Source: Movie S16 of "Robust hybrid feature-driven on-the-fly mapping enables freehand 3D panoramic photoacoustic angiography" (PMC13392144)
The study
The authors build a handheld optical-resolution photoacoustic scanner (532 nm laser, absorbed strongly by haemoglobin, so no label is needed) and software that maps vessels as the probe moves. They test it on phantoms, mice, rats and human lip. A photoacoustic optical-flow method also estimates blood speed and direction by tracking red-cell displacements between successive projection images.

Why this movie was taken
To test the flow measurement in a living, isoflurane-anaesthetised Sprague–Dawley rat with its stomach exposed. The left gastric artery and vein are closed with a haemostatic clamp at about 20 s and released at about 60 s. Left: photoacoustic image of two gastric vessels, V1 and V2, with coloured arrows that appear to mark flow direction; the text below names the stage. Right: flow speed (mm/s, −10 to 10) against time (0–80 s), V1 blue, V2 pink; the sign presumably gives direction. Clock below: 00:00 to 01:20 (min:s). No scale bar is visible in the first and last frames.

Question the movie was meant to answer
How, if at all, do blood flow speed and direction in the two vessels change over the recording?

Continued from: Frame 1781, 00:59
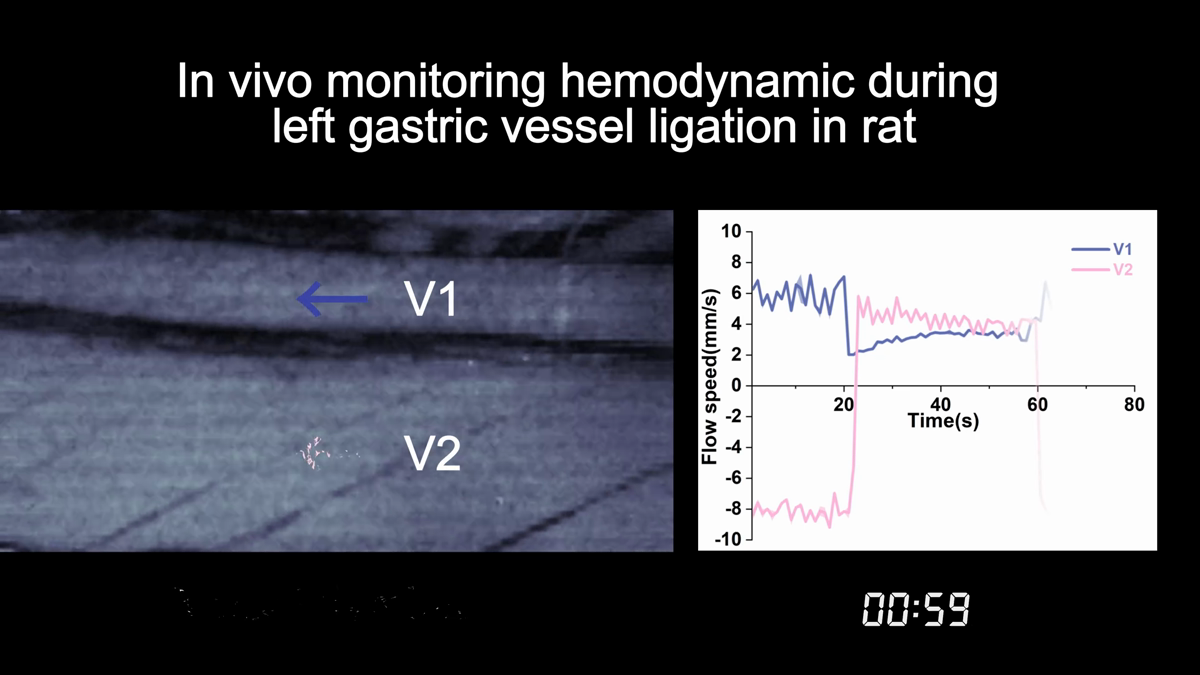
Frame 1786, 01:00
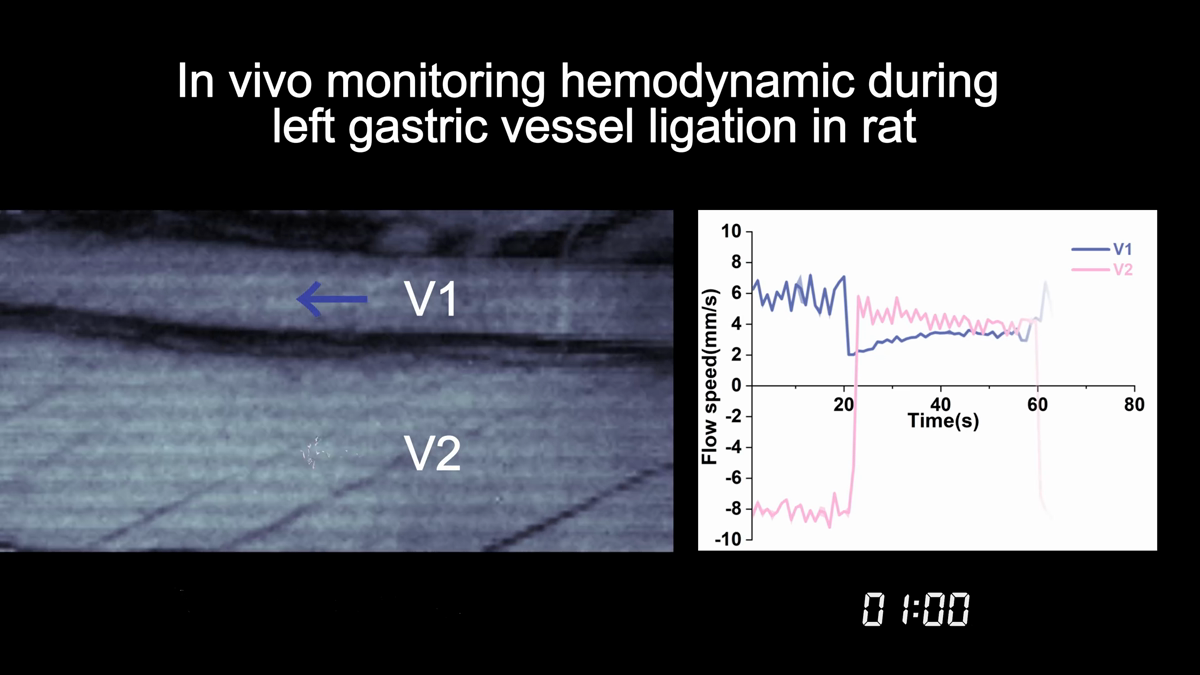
Both vessels are still in mid-transition, and this fraction of a second adds almost no new flow information. V1's red cells are drifting slowly against its arrow, while V2's patterns are too indistinct to follow. The faint trace segments still take V1 toward +6.5 mm/s and V2 through zero to about −8 mm/s, but they already run past the clock, so the return to baseline is indicated and not yet established. V2's backward arrow has nearly faded with no opposite arrow in its place, which marks a change of stage and does not mean its blood has stopped.

V2's blood column suddenly looks brighter, mostly in stripes along the vessel, and V1 brightens at the same instant. Refilling with more red cells would hardly reach both vessels at once, so uneven pulse energy or focus between scan lines is the better explanation for this jump. V2's oblique lines hold their place and neither lumen empties.

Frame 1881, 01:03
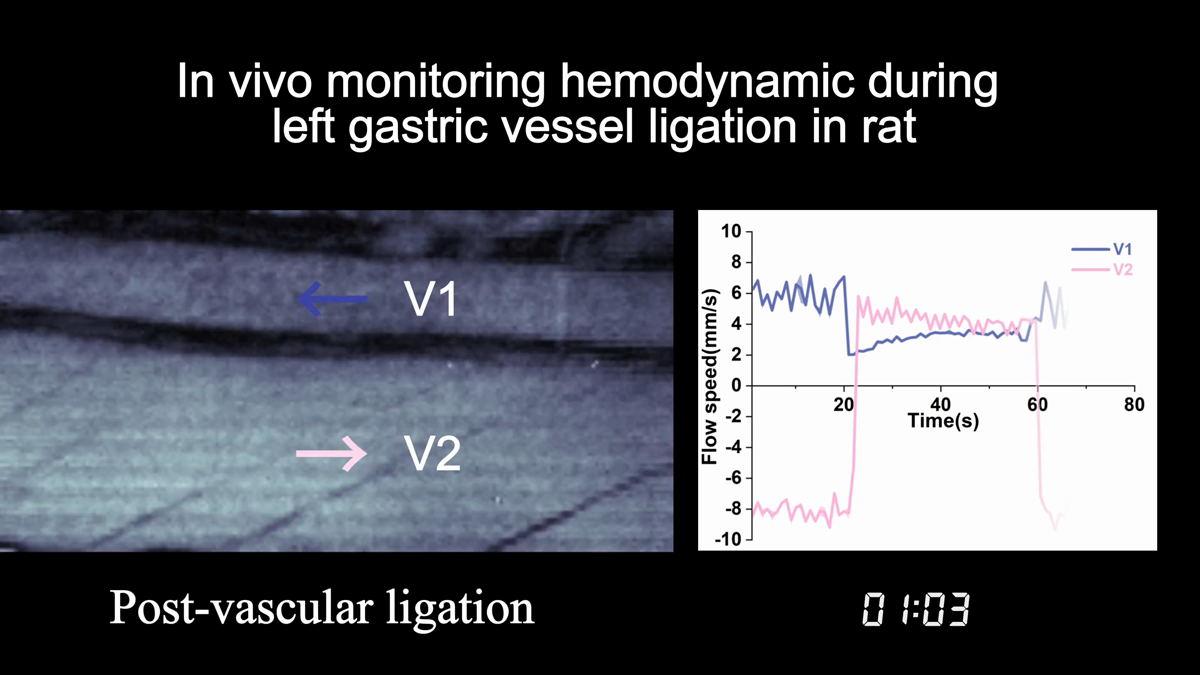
V2's blood is running in its original direction again, opposite to V1's, so reopening the usual route has restored the pressure gradient that the clamp had flipped. The stage label now reads "Post-vascular ligation", V2's arrow has returned to its pre-clamp direction and its trace holds at about −8 to −9 mm/s. V2 brightens back close to its pre-clamp level and its wall facing V1 returns most of the way, as if the blood that entered during clamping is leaving and the pressure has dropped.

V1 does not simply speed up. Its blood first slips backward, by one to two vessel diameters, until about 00:61, a reversal that the trace, always positive, does not show. Forward flow then resumes abruptly: a front of darker blood enters from V1's upstream end and sweeps along it at about two diameters per second, pushing out the brighter blood that filled it during clamping. The backslip fits a pinched segment refilling, and the front fits fresh inflow, though neither source is in view. The darker signal is not a measure of oxygen at this single wavelength.

V1's trace swings between roughly +4 and +6.5 mm/s. Arterial pulsation sampled too slowly would look this irregular, but tracking error could too. V2's brief reach to about −9 mm/s barely differs from baseline, so reactive hyperaemia remains unsupported.

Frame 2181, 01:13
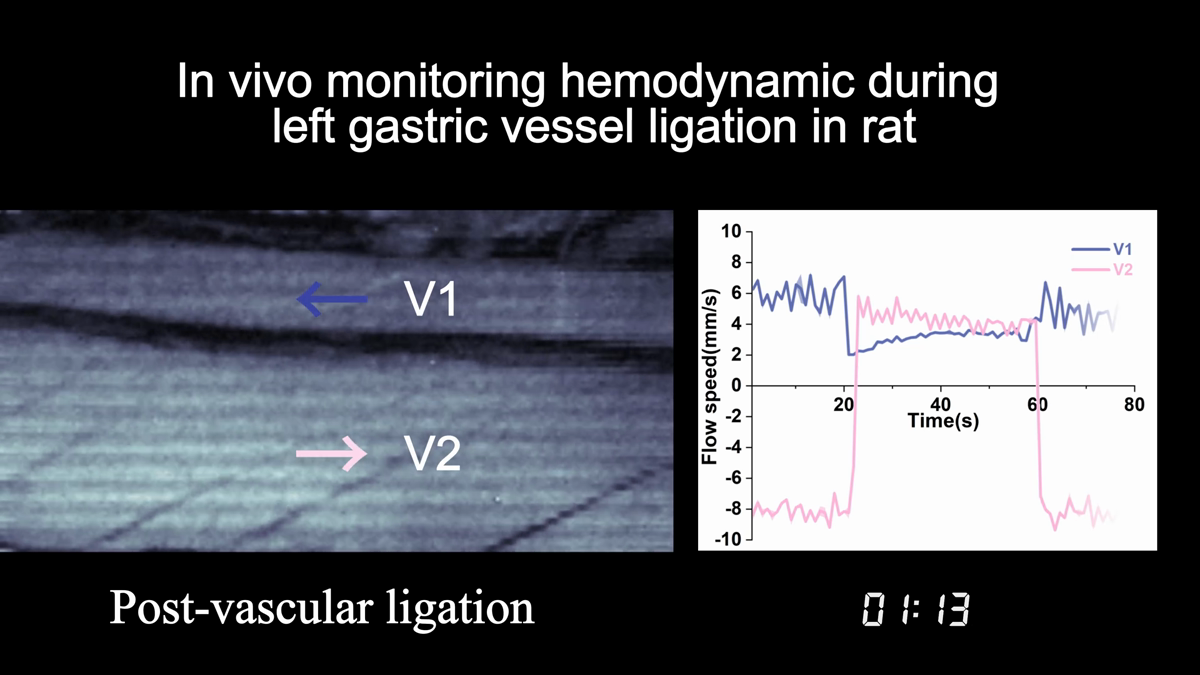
V2 has held its original direction for about ten seconds, so the reopened route is sustaining its pre-clamp pressure gradient. Its blood runs at about −7 to −9 mm/s, matching baseline in level and scatter, and its red-cell patterns move at about their pre-clamp pace. The reversal is therefore fully reversible over this period.

V1's trace recovers only partly. The front of darker blood finishes crossing V1 near 00:64, and after the first peak near +6.5 mm/s the plotted speed swings mostly between +3.5 and +5 mm/s, above its clamped plateau but below its baseline of +5 to +7. The red-cell patterns do not clearly confirm this: V1's blood moves too fast to follow precisely, and they look no slower than before clamping. Clamp-induced spasm upstream or downstream, or collaterals still sharing the supply, could lower V1's speed, but so could tracking error. Nothing here supports reactive hyperaemia.

V2's average brightness has returned to its pre-clamp level, beneath stripes that come and go. The stripes are probably uneven imaging, whereas the lasting recovery fits the original blood filling the lumen again. V2's near wall has mostly returned, while its far wall stays slightly outside its first position, so any distension has only partly resolved or the tissue has shifted.

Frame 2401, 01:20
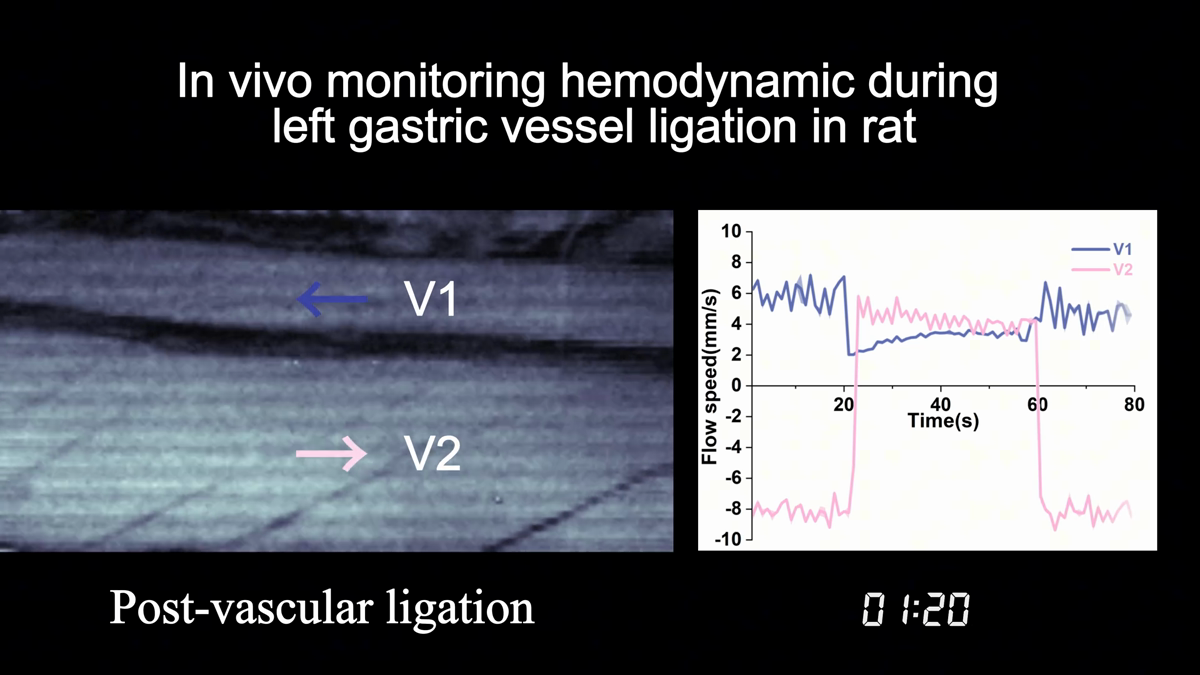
The reopened circulation holds its pattern to the end: V2 keeps its original direction at about −7 to −9 mm/s, while V1's trace stays below its former level at roughly +3.5 to +5.5 mm/s. V1's shortfall is only about 1 mm/s, close to its scatter, but it has lasted some 15 s. Lingering resistance or shared collateral supply remains possible, as does slow baseline variation. Red-cell patterns in V1 show no clear slowing, so tracking error is possible too.

V1's swings are informative: the trace now fluctuates at speeds not far above its smooth clamped plateau near +3.5, so speed-dependent tracking error alone is a poor explanation. The direct route probably transmits pulsation that the collateral route damped, though the sampling cannot prove this.

Across this single clamp cycle, V1 slowed almost to a stop, crept forward and slipped backward only briefly at release, whereas V2 reversed throughout clamping and then returned. V2 widened by a few percent while clamped and narrowed again along part of its length, with no similar change in V1. Redirected pressure gradients explain this better than active constriction or dilation: a blocked outlet would both reverse and distend a compliant vein. V2 is therefore probably the vein and V1 the artery, but nothing in the movie proves it.

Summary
Two neighbouring gastric vessels carry blood along pressure gradients set by their connections to the rest of the stomach's circulation. Before clamping (0–19 s), blood ran in opposite directions: V1 at about +5 to +7 mm/s and V2 at −7 to −9 mm/s. At about 19–20 s, clamping cut V1 to roughly +2 mm/s, and V2 turned at nearly the same moment, reaching between +5 and +6 mm/s on a trace that lags the vessel by some 3 s. Dimmer blood entered V2 from its former outflow end and filled it, and V2 widened by at least 4–7%. Both vessels then carried blood the same way for more than 30 s, V1 creeping up and V2 easing until both ran near +3.5 to +4 mm/s. Open branches or collaterals probably fed them, although incomplete closure is possible and no such route is visible. From about 58 s, release ended this pattern. V1 slipped backward by one to two diameters, then a front of darker blood swept forward through it from about 61 s; V2 regained its original direction, brightness and speed, about −8 mm/s. V1's trace then ran mostly at +3.5 to +5.5 mm/s. Redirected pressure, with passive distension of V2, explains these changes better than active constriction or dilation.

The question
Clamping slowed V1 to about a third of its baseline, almost to a standstill at first, while keeping its direction, and reversed V2 at a somewhat lower speed. Release restored V2's direction and speed; V1's plotted speed recovered only partly, after a brief backslip that the trace does not show. The movie answers the direction question clearly, because moving red-cell patterns confirm V2's reversal and return independently of the arrows: compare 00:17 (opposed flow), 00:20–00:23 (stall and reversal), 00:43 (sustained same-way flow), 00:58–01:03 (release) and 01:20 (final state). It answers less well on exact timing, since trace and vessels disagree by up to about 3 s, and on absolute speed: there is no scale bar, and the plotted mm/s would make V2 over 5 mm wide, implausible in a rat. It shows one animal and one clamp cycle. Artery and vein remain unproven, but V2's distension behind the clamp favours V2 as the vein.

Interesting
First, V2's sustained reversal with distension and dimmer blood suggests a vein whose outlet is blocked and which is fed from another source. In human portal hypertension the left gastric vein can likewise flow away from the liver [PMC3056627]. I am confident about the reversal, less about the anatomy, because the clamp could also have moved the tissue. Wide-field angiography with suspected collaterals closed one at a time, plus two-wavelength oxygenation imaging, would test this.

Second, V1's backslip at release, followed by a front of darker blood, may show a pinched segment refilling before inflow resumes. The movement is clear; the cause is a guess. Imaging the clamp site and releasing artery and vein separately would distinguish the possibilities.

Third, V1's plotted fluctuations almost vanished during clamping and returned after release, although breathing-like tissue sway continued. A collateral route may damp arterial pulsation reaching V1, but tracking error remains possible; confidence is low. V1 also regained speed over about 20 s of clamping, in both trace and red-cell patterns, whereas its late shortfall of about 1 mm/s appears only in the trace. Faster sampling with ECG, arterial pressure and breathing records, a longer recording and sham clamping would help.

